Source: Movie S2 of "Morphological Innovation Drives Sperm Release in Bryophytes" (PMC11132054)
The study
The authors film antheridia (the male organs, a single layer of jacket cells around the sperm-forming cells) of the moss Physcomitrium patens in water. They ask how sperm are released, using microscopy, measurements of cell shape and cell wall, and a mutant. They also compare the liverwort Marchantia polymorpha.

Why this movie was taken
It is part of the basic description of sperm release in P. patens. It shows sperm cells, each with two flagella, in the sperm mass that has come out of an antheridium. Antheridia were isolated by hand and placed on a slide in pure water. The plant is presumably wild type (Gransden strain), though this is not stated for the movie. Single panel, transmitted-light colour microscopy with no fluorescent marker, so colours are not reporters. The yellow-brown bodies and the object at the right edge are not identified by the paper. Scale bar 5 µm. There are 195 frames; no clock is printed and the frame interval is not stated.

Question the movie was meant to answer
What do the sperm cells in the mass do after release from the antheridium?

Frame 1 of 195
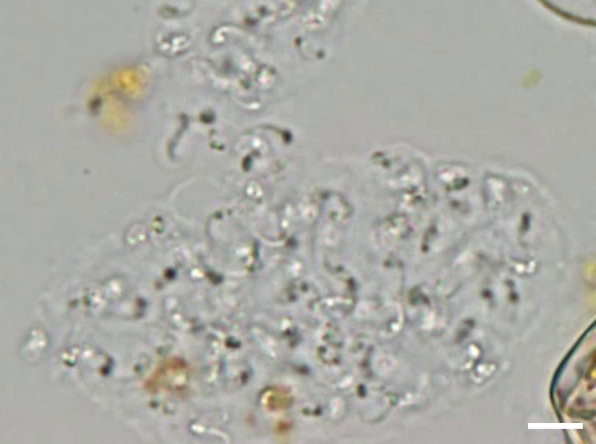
The sperm of *Physcomitrium patens* have left the antheridium but still sit together in a cohesive mass, so release from the organ and dispersal into water are separate steps. In mosses generally, each sperm is a slender, helically coiled cell. Its nucleus is condensed into a thin curved rod, nearly all cytoplasm is stripped away during maturation, and two flagella arise near the front end, beside a mitochondrion. The cell must swim through a water film to reach an egg, so wetting is the natural trigger for release. This movie asks what the sperm do once the jacket no longer confines them: whether they beat their flagella, uncoil, or swim away.

Here dozens of cells lie in a mass nearly 50 µm long, with a faint, smooth outline suggesting a shared matrix, probably mucilage from the antheridium. Many appear as hooks or rings a few micrometres across, as expected of compact dense nuclei seen at different angles; they look dark or bright depending on focus. Small refractile granules beside some coils may be leftover cytoplasm or plastids. A looser group trails from the upper side, perhaps spreading outward. Fine threads could be flagella, but one still frame cannot show whether they beat.

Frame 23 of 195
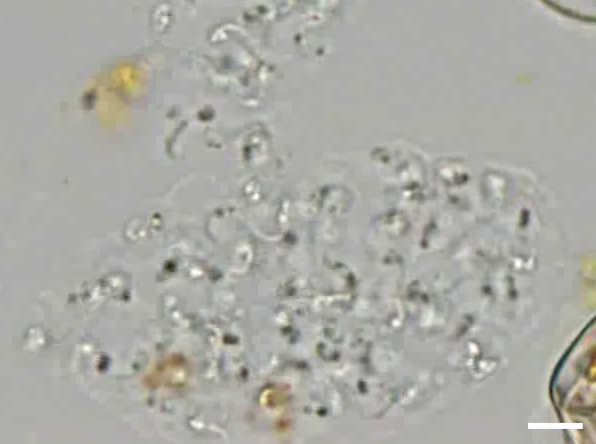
Several sperm are already circling inside small fixed spaces while most of their neighbours stay still, so the mass holds swimming cells but is not dispersing. Next to a large dark spot below the centre, a slender bright sperm passes over the top of a space 3-4 µm across, down the side beside that spot and underneath, about four fifths of a lap counter-clockwise as viewed. Beside the straight bright rod at the centre, a compact dark body goes round about one and a half times in the same sense, and a bright spot follows a wider, overlapping path. These are probably two sperm at different depths. Toward the tapered end, a dark body slides under its bright neighbour and starts up the outer side, and another sperm rolls from dark spot to curved rod and back twice.

One-way travel fits dynein-driven flagellar beating against a wall better than drift or Brownian tumbling, although no flagellum is resolved. In *P. patens*, sperm are released each inside a thin "vesicle" wall (PMC8128824), which may be these spaces. In the trailing group an arc draws in to form a tight ring, and a small dark body begins to separate from a rod, but no sperm clearly swims away.

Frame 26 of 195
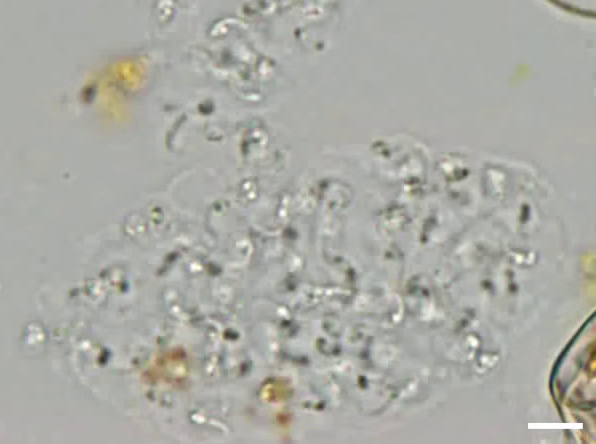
The mass still holds its sperm, and several of them continue round their small spaces. The dark body of the fast central circler moves roughly 2 µm, from underneath its path to the side facing the straight bright rod, while the bright spot beside it rises to the top of its own wider path. The slender sperm near the large dark spot climbs the far side of its space by nearly 1 µm and now stands upright. Each keeps the direction it had before, as a cell driven by its flagella round a wall would, and as a passively tumbling cell would not.

In the tapered half, the sperm that rolled from spot to rod and back does so again: its dark spot draws out into a slanted rod beside a bright neighbour that keeps its place. Most other coils and hooks keep their shapes, and the shared shift of the mass with the objects outside it is not swimming. Near the centre, a fine curved thread running into a hooked dark cell becomes clear as compression eases. It may be a flagellum or a thin cell end, but it shows no beat.

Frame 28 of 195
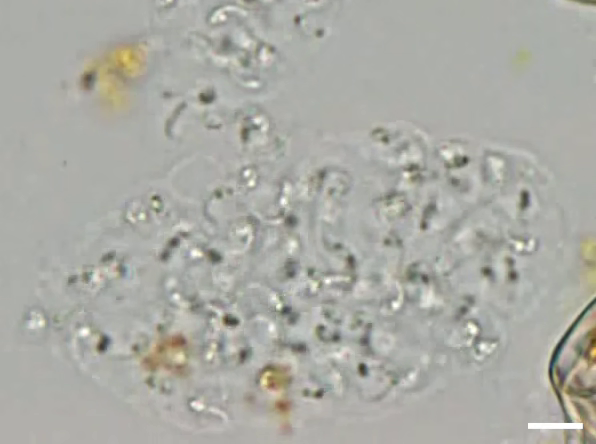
The sperm are still held in the mass, and the changes near its centre come from cells passing round fixed spaces. The dark body of the fast circler reaches the left end of the straight bright rod, so the rod seems to gain a bent end beside a dark spot. The rod itself has not curled: the neighbour has moved against it, by nearly 1 µm in two frames. Below, the slender sperm near the large dark spot begins to arch over the top of its space, where it appears as a pale arc. A second pale arc lies above it and ends at a bright spot over a pair of dark spots; this may be the thin part of another bent cell.

The whole mass shifts together with the object beside it, so that displacement is drift or stage movement and not locomotion. Against it, the hooked cell with the long thread keeps its shape and shows no beating. Continued one-way motion favours flagellar drive in the circling cells, while the still cells may be passive, inactive or more tightly held.

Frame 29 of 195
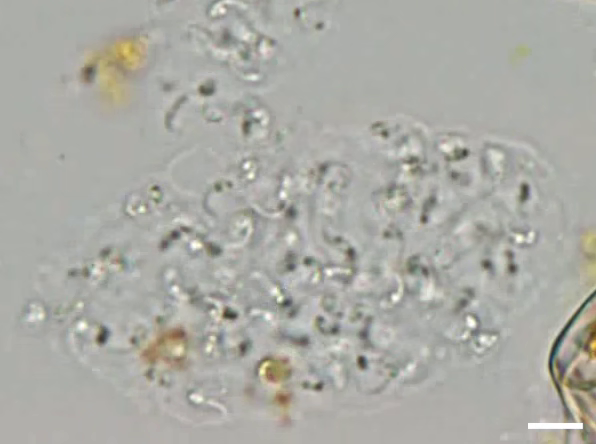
The sperm remain held in the mass, and in this single frame the circling cells take another small step. The dark body of the fast circler edges along the left end of the straight bright rod, so it and the bright spot below it look like a small hook while the rod stays straight. The slender sperm near the large dark spot bends farther over the top of its space, its thin part leading and a bright spot behind. Both steps continue the direction of earlier frames, so they fit flagellar propulsion round a wall, although a step this small would prove nothing alone.

Above that sperm, the other pale arc can be traced farther, from a bright spot over the pair of dark spots. It is probably the slender body of a bent cell turning into view, although clearer image detail could add to the effect, and I do not count it as a flagellar beat. Most other hooks keep their shapes and spacing, so the activity belongs to a few cells and not to flow through the mass.

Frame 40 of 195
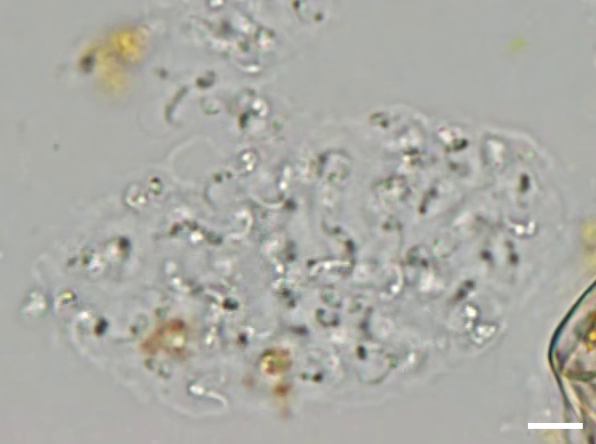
The sperm are still inside the mass, and those near its centre keep circling while one neighbour changes posture strongly. The slender sperm near the large dark spot goes over the top of its space, down beside that spot and partly underneath, about 0.6 of a lap. The dark body of the fast central circler makes nearly a full lap, so dark spots near the straight rod seem to open into an arch and close again. The bright spot on the wider path passes over the top to the opposite side. All three keep the counter-clockwise direction seen earlier, which is hard to explain without beating flagella, though none is resolved.

Between them, a pale arc swings upright into a slanted, beaded rod with a dark end, holds that posture for several frames, then shortens and blurs, probably as a stiff cell tilts out of focus. The adjacent straight rod and the hooked cell with the thread move only with the shared drift. Toward the tapered end, the dark body comes over the top of its round outline from the outer side, where it looks dense and compact. No cell leaves.

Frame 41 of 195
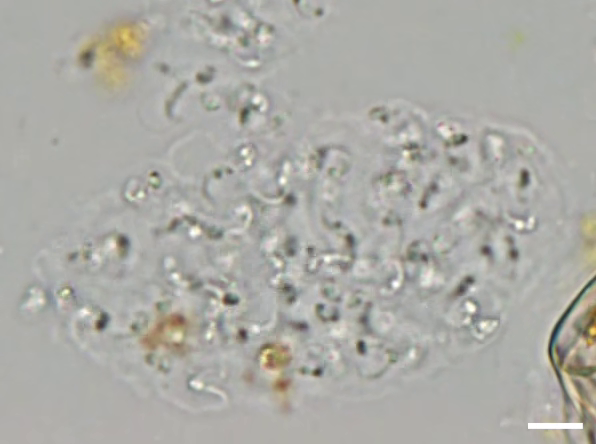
The sperm stay held in the mass over this single frame, and the two clearest circlers each advance a little. Below the centre, the slender curved thread about 3-4 µm long is the thin body of the sperm that came down beside the large dark spot and is now passing underneath its space, with a brighter spot near one end. It moves nearly 1 µm along the lower edge. Its length and curve fit a drawn-out sperm body following a wall, although a flagellum may contribute to the thin part.

At the centre, the dark body of the fast circler separates slightly from the left end of the straight bright rod, which keeps its length and angle. This is the same place it passed about 13 frames ago, so it has completed a lap and not tilted with the rod. Nearly all other cells, including the hooked cell with the thread, move only with the shared drift, so vigorous motion of a few sperm still produces no dispersal.

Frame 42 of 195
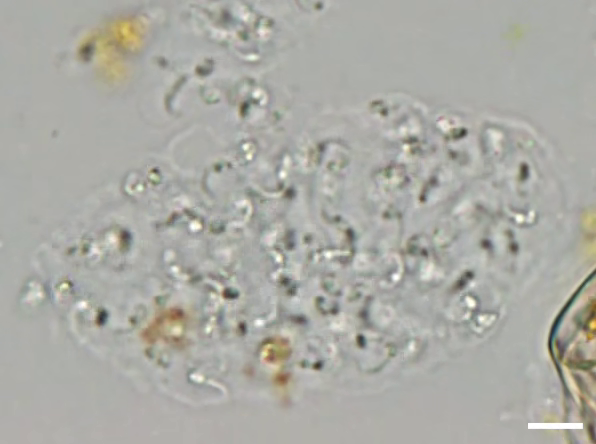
The sperm remain held in the mass while the circlers take another step. The dark body of the fast circler moves roughly 0.7 µm up past the left end of the straight bright rod, beyond the shared drift, while the rod keeps its length and angle. This step continues the path it took in its earlier lap, so the dark body is probably the dense part of a swimming sperm and not a loose granule moved by Brownian motion. Flagellar propulsion in a narrow space would give such steady advance.

The slender sperm below keeps nearly the same curve as it passes underneath its space, but slides about 0.4 µm along it toward the far side. A stiff, coiled body carried round by flagella would look like this: its position changes while its shape does not. The surrounding hooks and rods keep their spacing, so the motion is local and the sperm are not dispersing.

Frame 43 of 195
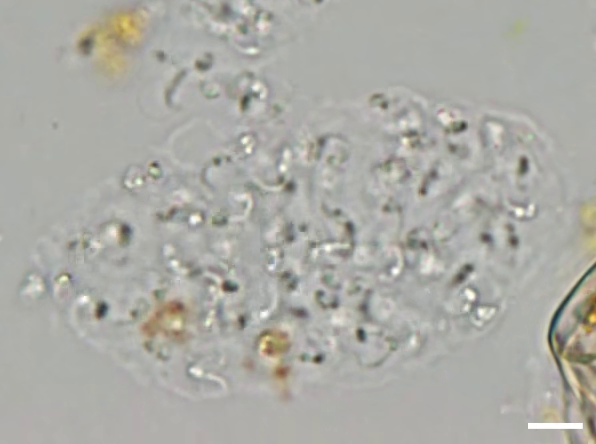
The sperm are still confined, and the fast circler's dark body continues up and over from the straight bright rod, by roughly another 0.7 µm beyond the shared drift, while the rod holds its length and angle. Its path bends round the centre of the group as in earlier laps, so sustained flagellar drive explains it better than Brownian steps.

Below, the slender sperm near the large dark spot starts up the far side of its space and looks brighter and thicker, with a bright lower end. It is probably tilting as it follows the wall, which confirms that the thread I described is mainly a thin sperm body and not a bare flagellum. Uneven compression may account for part of the brightening. Above it, the beaded rod has shortened into a blurred bright patch over the pair of dark spots. Most other sperm move only with the drift, and none is leaving the mass.

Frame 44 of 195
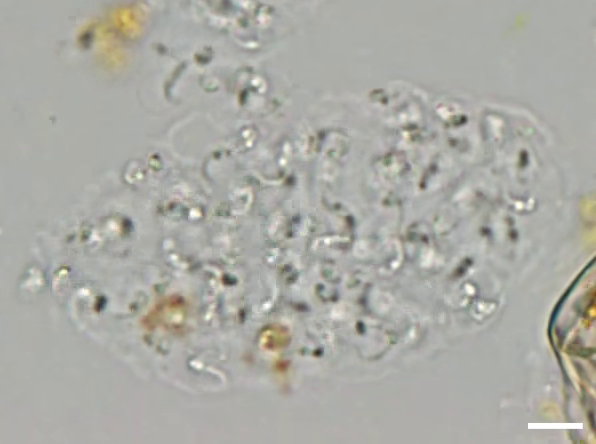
The sperm stay confined, and the fast circler swings its dark body over the top of its path. There it meets the darker material at the centre of the group, so the two look like a slanted pair of dark spots with a bright patch alongside. The body has therefore not been lost or stopped: it has moved round toward the position expected from its earlier lap, although blocky compression makes the exact outline uncertain.

The bright spot on the wider path moves down the opposite side, and the slender sperm near the large dark spot climbs the far side of its space with its curve unchanged. Three bodies moving the same way round, at different rates and on separate paths, cannot be carried by one shared flow. Flagella in each cell are the likely drive, though no stroke is resolved. The hooked cell with the thread and the straight bright rod stay in place, so this activity remains limited to a few loosely held sperm.

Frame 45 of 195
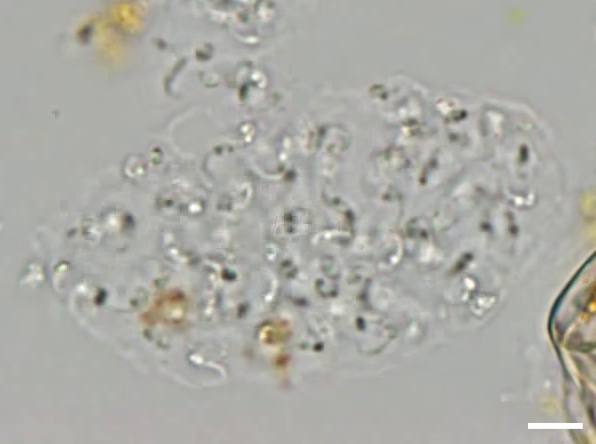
The sperm stay held in the mass, and the fast circler carries its dark body past the top and toward the side away from the straight bright rod. The pair of dark spots consequently turns nearly upright: one member stays with the mass while the other moves about 1 µm round the path. This is a cell travelling past central material, or a bent sperm turning about it, and it continues the same direction as before. A flagellar push against the wall of a small space is the likely cause.

The slender sperm near the large dark spot stands almost upright on the far side of its space, where it also stood about 22 frames ago, so it has completed close to one lap. A similar return by two neighbouring cells after different numbers of frames argues against stage movement and against random tumbling. The straight bright rod and the hooked cell with the thread keep their shapes, and no sperm leaves.

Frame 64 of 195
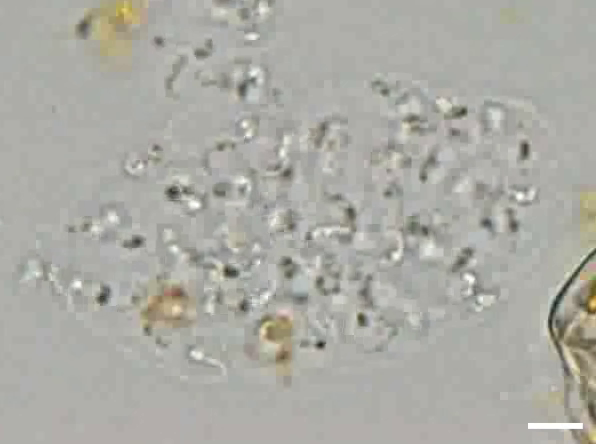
At least three sperm circle in and beside the central group, still without release. The slender one near the large dark spot stands upright at first, arches over the top of its space, reaches the side next to that spot, then passes underneath and back toward where it began. This is nearly a full lap of a path 3-4 µm across. The dark body beside the straight bright rod makes about one and a half laps, and the bright spot on the wider path nearly one, both counter-clockwise like the first. Steady one-way travel over repeated laps points to beating flagella, although I see none.

Toward the tapered end, a dark body moves about 2 µm down the inner side of a faint round outline and slows at the bottom, back where it was at about frame 13, so this cell has completed roughly one slow circuit in the opposite sense. In *P. patens*, each sperm is released inside a thin "vesicle" wall (PMC8128824), a good candidate for what bounds these paths. Most other cells hold position, and none leaves.

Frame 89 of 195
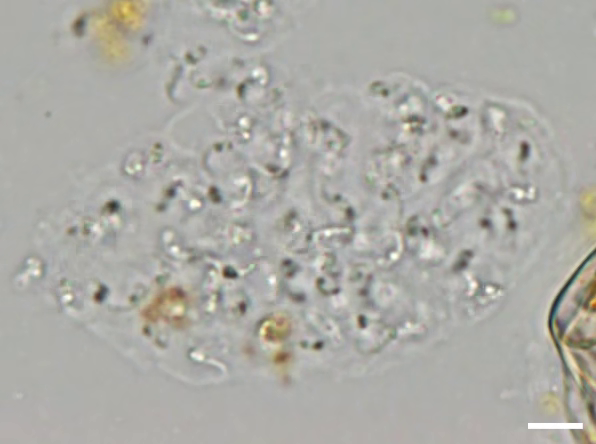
The circling sperm keep going round, which strengthens the case for active swimming inside closed spaces. The slender one near the large dark spot rises on the far side, passes over the top and beside that spot, sweeps underneath and climbs again, just over one lap. The dark body at the centre makes about two laps in the same 25 frames, and the bright spot overlapping it about one. Neighbours differing nearly twofold in pace, each steady, point to separate flagellar motors.

Clearer image detail reveals faint round outlines around several coils, including the first circler. They fit the individual "vesicle" walls in which *P. patens* sperm are released (PMC8128824), within the shared matrix. Toward the tapered end, the dark body climbs nearly 4 µm along the outer side to the top, completing a second clockwise circuit since about frame 32. Near it, another sperm turns from a compact spot into a slanted rod. Near the border on the broader side, a bright cell draws out and swings to a new angle. Many cells stay still, and none clearly escapes.

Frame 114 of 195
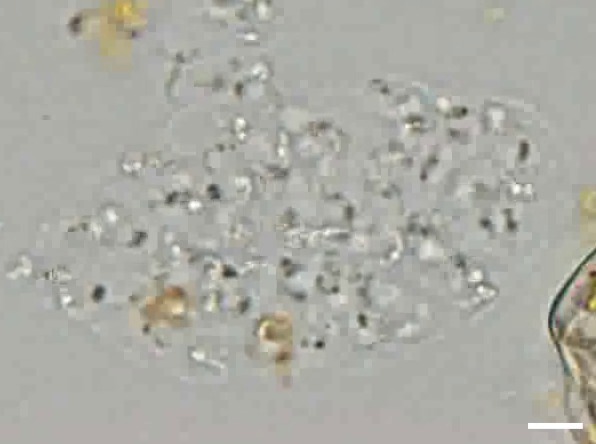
The sperm keep circling inside closed spaces at nearly constant pace. The one near the large dark spot makes about one and a quarter laps, over the top, beside that spot, clearly underneath and up the far side. The dark central body makes nearly two laps and the bright spot beside it nearly one, all in their usual direction. Such persistence is best explained by beating flagella, still unresolved, pressing each coiled cell against a confining wall.

Toward the tapered end, the dark body travels nearly 4 µm from the top of its outline down the side facing the centre, drawn out partway into a crescent like a curved cell following a wall. It has now come down this side on each circuit, so rocking is unlikely. Nearby, the slanted rod condenses to a spot and partly lengthens again.

A small dark body that left a rod in the trailing group has crept about 4 µm toward the yellow-brown body since about frame 15. It moves some ten times more slowly than the circlers, so this is probably drift. Most cells hold position, and fading of the outlines by compression does not show that envelopes are dissolving.

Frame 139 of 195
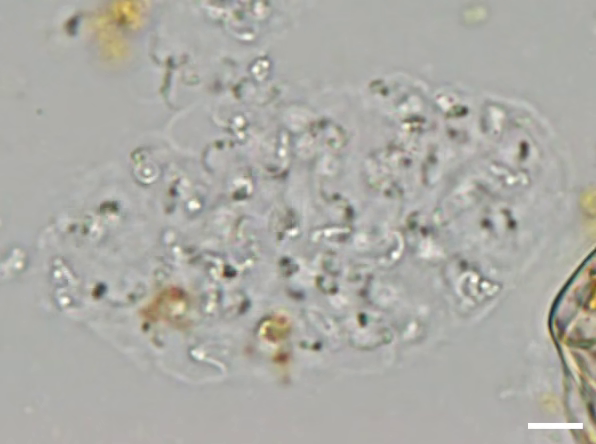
Several sperm keep swimming inside closed spaces, and the mass still holds them. The one near the large dark spot completes one lap: beside that spot, underneath, a slender curve on the far side, then a bright spot near the top. The dark central body makes nearly two laps and the bright spot overlapping it one. Their unchanged directions and steady paces keep flagellar propulsion the best explanation, although no flagellum is resolved.

Toward the tapered end, the dark body slows at the bottom, then travels about 4 µm back up the outer side, completing its third passage to the top at the same interval as before. At that tip, a small refractile body outside the border drifts about 1 µm farther out; it may be debris and is too slow to count as swimming. In the tapered half, another dark body moves about 2 µm into a bright hook, which then looks like a compact ring, perhaps one coiled sperm rolling. Near the broad end, a bright oval cell opens into a hook within a faint round outline.

As compression eases, the faint outlines and smooth border reappear, so they had not dissolved. No sperm clearly escapes.

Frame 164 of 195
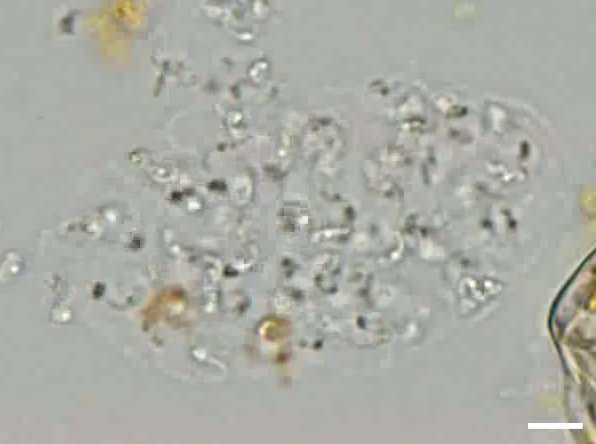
Sperm keep travelling and rolling inside closed spaces, at least four of them now on repeated one-way circuits. The one near the large dark spot makes just over one lap; blocky compression blurs it late, but its path continues. The dark central body makes about one and three quarter laps and the bright spot overlapping it about one. Toward the tapered end, the dark body lingers at the top of its outline, then moves about 4 µm down the side facing the centre, as on each earlier circuit. Flagella pressing the cells along a wall probably power all four.

In the tapered half, the dark body that had entered the bright hook moves back out about 2 µm while a bright oval remains, by reversible rolling or by two neighbours sliding past each other. Beside it, a steep pair of dark spots turns nearly level. Near the tip, a sperm that had lengthened into a bent rod separates into two bright spots and then loses contrast. It may be tilting, or changing shape.

The refractile body outside the tip stops drifting. Most sperm stay put and none clearly escapes, so movement alone has not yet freed them.

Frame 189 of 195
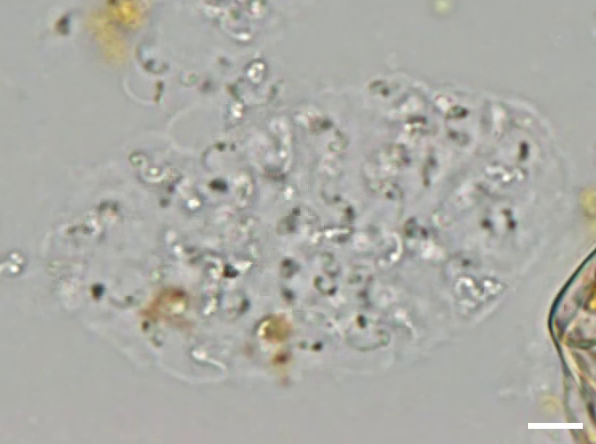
The sperm keep swimming in place, and the four circlers hold their directions. Near the large dark spot, the slender sperm makes one more lap, hard to see at first under compression, then clear as it sweeps underneath and climbs the far side. The dark central body makes nearly two laps and the bright spot beside it a little over one. Toward the tapered end, the dark body lingers at the bottom of its outline, then climbs about 4 µm to the top on the outer side. Its arrivals there have come every 51-56 frames, too regular for rocking or tumbling.

In the tapered half, a dark spot draws out into a nearly level row, then becomes a steep pair, probably by pivoting. Near the tip, the cell that lost contrast is now a pale, grainy patch even when detail returns: it has left focus, rounded up or broken down. In the trailing group, a thin pale arc over 3 µm across stands beside a dark rod. A faint arc was already there in the early frames, so an envelope edge is likelier than a newly unfurled flagellum. The mass's border persists and no sperm clearly escapes.

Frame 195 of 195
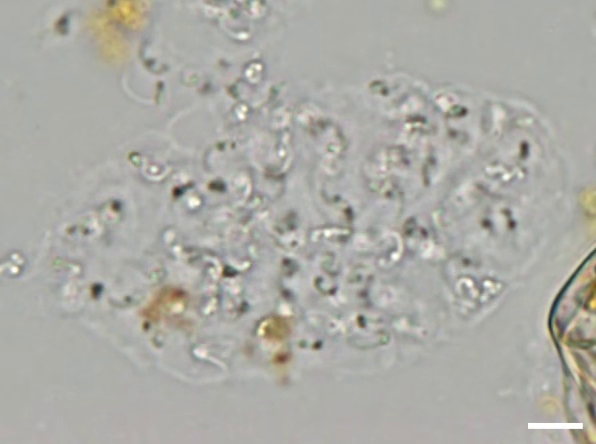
The sperm keep swimming in confinement until the recording ends. Above the central group, the bright body on the wider path passes over the top and starts down the far side, about 2-2.5 µm, while the dark body beneath it makes half a lap. The bright body is a separate circler from the slender sperm near the large dark spot, which is meanwhile going down beside that spot under blurring compression. The tapered-end circler is at the top of its outline, darkening and edging inward as on earlier circuits. In the tapered half, a steep pair of dark spots joins into a slanted rod, then a dense dark body, as one bent cell would if it tilted through focus.

The border persists and I see no clear escape. After leaving the antheridium, then, some sperm swim actively, probably by flagellar beating, round small closed spaces that may be the vesicle walls known from *P. patens* (PMC8128824). Most stay nearly still, perhaps less active or more tightly held. Dispersal probably requires that confinement to loosen, which this movie does not show.

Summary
Mature *P. patens* sperm are slender, coiled cells with a dense nucleus and two flagella, released each inside a thin "vesicle" wall (PMC8128824). Here they are already outside the antheridium at frame 1, and dozens stay in a mass nearly 50 µm long with a faint border, probably mucilage. At least four sperm circle in fixed spaces from the first frames to the last. One below the centre makes about 8.5 laps of a path 3-4 µm across, at 20-24 frames per lap. At the centre, a dark body makes about 14.5 laps (about 13 frames each) and an overlapping bright body about 8.5 (about 23 frames each). These three go counter-clockwise as viewed. A fourth, toward the tapered end, goes clockwise, reaching the top of its path at about frames 32, 88, 140 and 191. Other cells roll or pivot in place, and most hold position while the mass drifts as a unit. The border and many hooks persist at frame 195. Flagellar beating probably drives the circling. No frame interval is given, so speeds in real time are unknown.

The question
Largely answered. After release, some sperm swim round and round within small spaces while the mass holds together; others roll or stay still, and none clearly swims away. The best evidence is the repeated one-way laps of four cells across frames 1-195, with different paces and both directions. Shared drift, flow or Brownian tumbling would not produce this, although no flagellar stroke is resolved and small turns elsewhere could be passive. In the trailing group, a small dark body creeps about 4 µm between frames 15 and 114, some ten times more slowly than the circlers, so it looks like drift. The movie does not show how or when sperm disperse, or prove what holds them. In another movie of the same study, a released sperm swims freely, so confinement is not the final state for all.

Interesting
First, each circler keeps its direction and nearly its pace, three one way and one the other. Intrinsic handedness could give both senses if cells face opposite ways to the viewer; persistence along a wall could too. I am confident of the directions but unsure of the cause, with only four cells. High-speed imaging of many cells with known orientation would test it.

Second, neighbouring sperm differ: laps take about 13, 22, 23 or 53 frames, and most cells do not circle. Maturity, energy supply, depth or tightness of confinement could explain this. The difference is clear, its cause unknown. Viability and mitochondrial dyes, with flagellar imaging, could separate these causes.

Third, faint round outlines surround several coils, and many laps did not visibly open them. They fit the vesicle walls described in this species (PMC8128824), so escape may require the wall to break or loosen besides swimming. I am moderately confident of the outlines, but not of their composition. Polysaccharide and membrane stains, wall-degrading enzymes, and longer recordings with immobilised sperm as controls would test this.

